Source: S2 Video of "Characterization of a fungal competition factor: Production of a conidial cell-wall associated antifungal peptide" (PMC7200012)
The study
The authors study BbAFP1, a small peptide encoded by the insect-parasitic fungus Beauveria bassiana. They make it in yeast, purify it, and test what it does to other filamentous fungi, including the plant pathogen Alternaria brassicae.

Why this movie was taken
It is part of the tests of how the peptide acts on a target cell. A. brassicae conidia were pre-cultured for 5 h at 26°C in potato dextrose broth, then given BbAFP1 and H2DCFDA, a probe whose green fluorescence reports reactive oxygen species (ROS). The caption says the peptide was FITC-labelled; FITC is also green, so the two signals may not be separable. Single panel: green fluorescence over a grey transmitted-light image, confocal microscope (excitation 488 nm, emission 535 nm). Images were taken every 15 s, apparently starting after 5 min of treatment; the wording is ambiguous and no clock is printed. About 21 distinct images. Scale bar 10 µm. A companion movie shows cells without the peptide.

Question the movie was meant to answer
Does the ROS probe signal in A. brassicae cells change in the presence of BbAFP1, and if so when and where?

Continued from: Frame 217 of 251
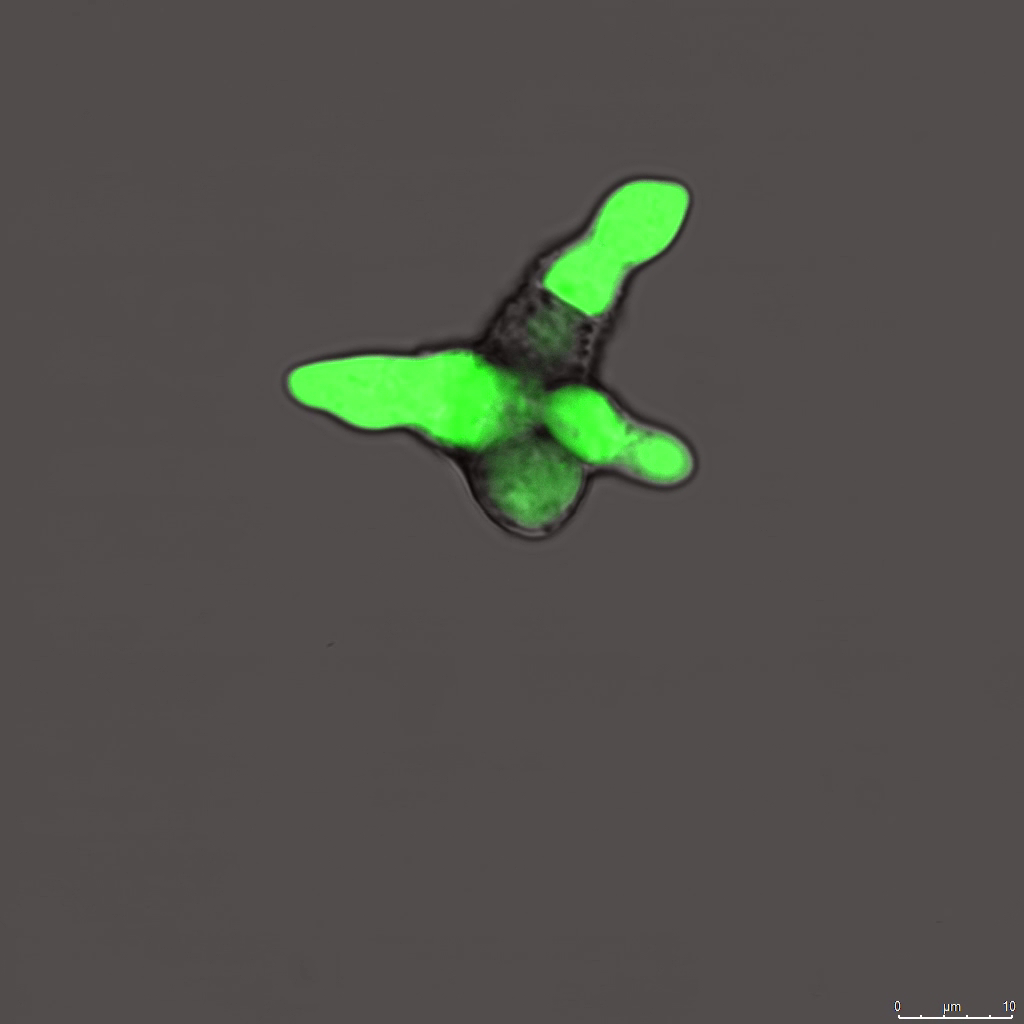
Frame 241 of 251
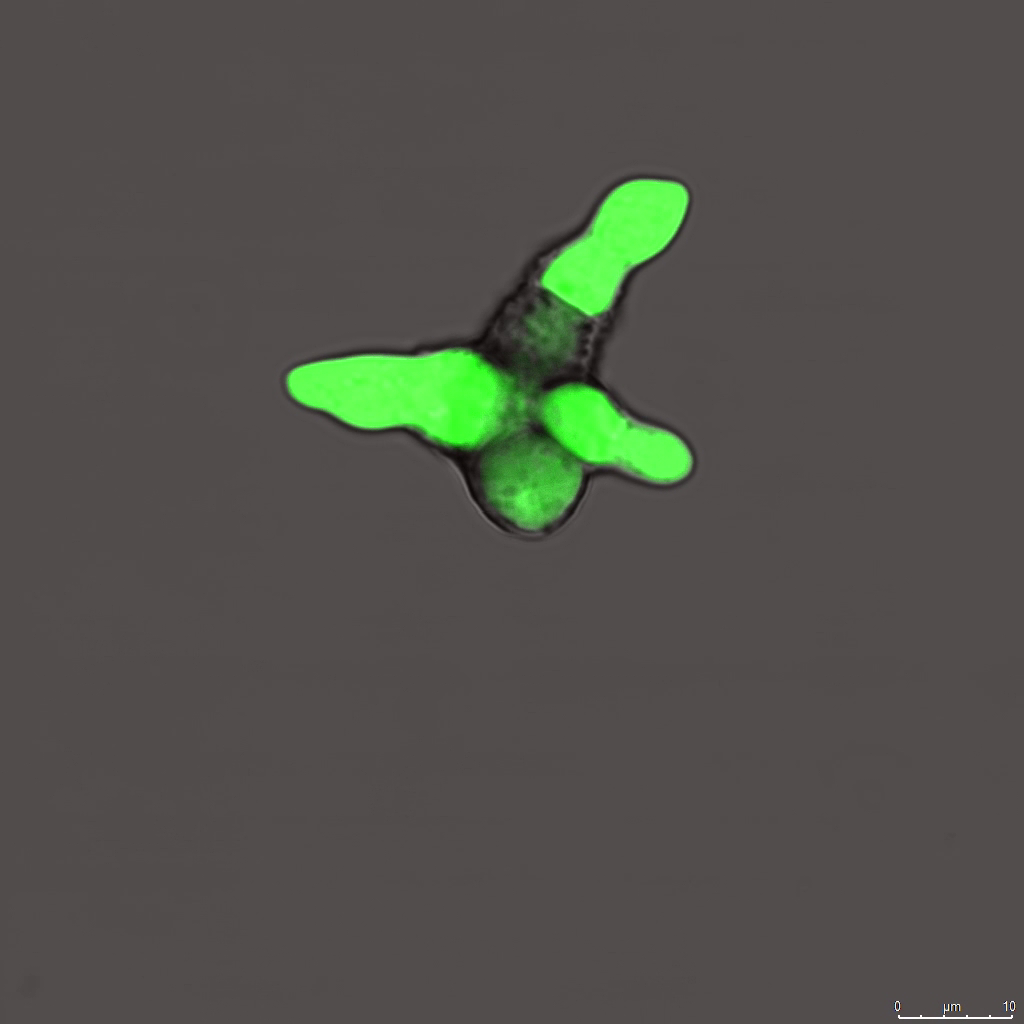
The stub, among the last compartments to respond, has now caught up with the two long germ tubes. Over about 30 s, the last dim gap between its outer half and the cell at its base closes until nearly the whole stub saturates. It took roughly 2 min from first glow to get there, whereas the second tube needed just over 3 min to saturate along its full length, so a late start need not mean weak oxidation. Delay and rate may have different causes, such as slow probe or peptide entry followed by rapid oxidation, though dye from the lit basal cell may have helped fill the stub. My early idea that the stub contained few mitochondria or little esterase can be dropped.

The pigmented cells no longer behave alike. The rounded conidial cell gains about half again in 30 s, its steepest rise so far, around small dark inclusions that are probably vacuoles or lipid droplets. The granular cell also climbs steadily but remains dim and still meets the second tube at a sharp septum. The cell beside the first tube, in contrast, has levelled off below saturation, perhaps because its probe is used up or dye is lost as fast as it forms. The compartments therefore remain chemically distinct.

The surrounding medium stays dark and every outline holds, so there is no sign of bulk leakage or bursting, although subtler membrane damage cannot be excluded.

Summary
A germinated *Alternaria* spore is a set of cells divided by septa, each with its own metabolism and antioxidant defences. In ROS-sensing use, H2DCFDA enters, is trapped by esterases and fluoresces when oxidised. Times here count from the first image and assume 15 s spacing.

No compartment fluoresces at 0 s. The first germ tube glows faintly by 15 s and is nearly saturated by 75 s. The second begins at about 45 s as a separate patch. The conidial cell at the stub's base follows from about 90 s, the rounded cell, the stub and the cell beside the first tube by 180 s, and the granular cell beneath the second tube by 225 s. By 300 s both tubes, the stub and its basal cell are saturated or nearly so, the rounded cell is intermediate and still rising, the cell beside the first tube has levelled off, and the granular cell remains weak.

Several onsets begin away from lit neighbours, so most compartments probably respond locally; at the stub's base and beside the first tube, dye may also cross a septum. Oxidised probe then accumulates inside cells that keep their shape, but the chemical source of the signal is unproven.

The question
Yes: the green signal rises strongly in the presence of BbAFP1. It appears first in one germ tube (frame 25), then the second (frame 37), the stub's basal cell (frame 109), and nearly every visible compartment by frames 181-241. It fills cell interiors rather than rims.

The companion spore without peptide also lights up cell by cell, but weakly: two cells reach less than a fifth of the brightness displayed here, the first fades again within about 3 min, its conidium shows only a trace, and its tip and bud stay dark. The contrast supports a response to BbAFP1 and makes laser oxidation alone unlikely. Staggered onset by itself is not evidence of the peptide. One spore per condition, with unknown display matching, cannot prove cause.

FITC-peptide is a less likely source. In the companion movie of labelled peptide alone, it outlines walls and septa at its first image, about 10 min into treatment, and granules spread inside one tube only after roughly 50 min; no such rim appears here. Saturation prevents measuring the rise's final size, and the start relative to peptide addition is uncertain.

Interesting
1. The compartments start minutes apart, yet the late stub rises faster than the second tube, filling in about 2 min against just over 3. Delay may reflect peptide or probe entry, and rate may reflect oxidation, though the stub may also receive dye from its basal cell. The asynchrony is clear; the explanation is a guess. Genetically encoded redox sensors with a red-labelled peptide could separate them.

2. The septum beneath the second tube keeps a steep signal step to 300 s, whereas the stub and its basal cell become joined by signal. The first pore may be closed, perhaps by a Woronin body, which in *Aspergillus* plugs about half of the septa nearest the tip (PMC5519613), although pigment or low probe loading in the granular cell could exaggerate the step. I am moderately confident that exchange is restricted there. Photobleaching one side, or marking Woronin bodies, would test this.

3. No clear tip growth is visible: over 5 min the tubes' apparent length changes by about 0.5 µm or less, while the spore drifts and the focus shifts enough to blur such a difference. The peptide-free spore does not clearly lengthen either, so this stillness cannot be credited to BbAFP1; the imaging conditions or a window too short for slow germ tubes could explain it. Longer imaging before and after peptide addition, with a membrane-integrity dye and washout, would test arrest and recovery.

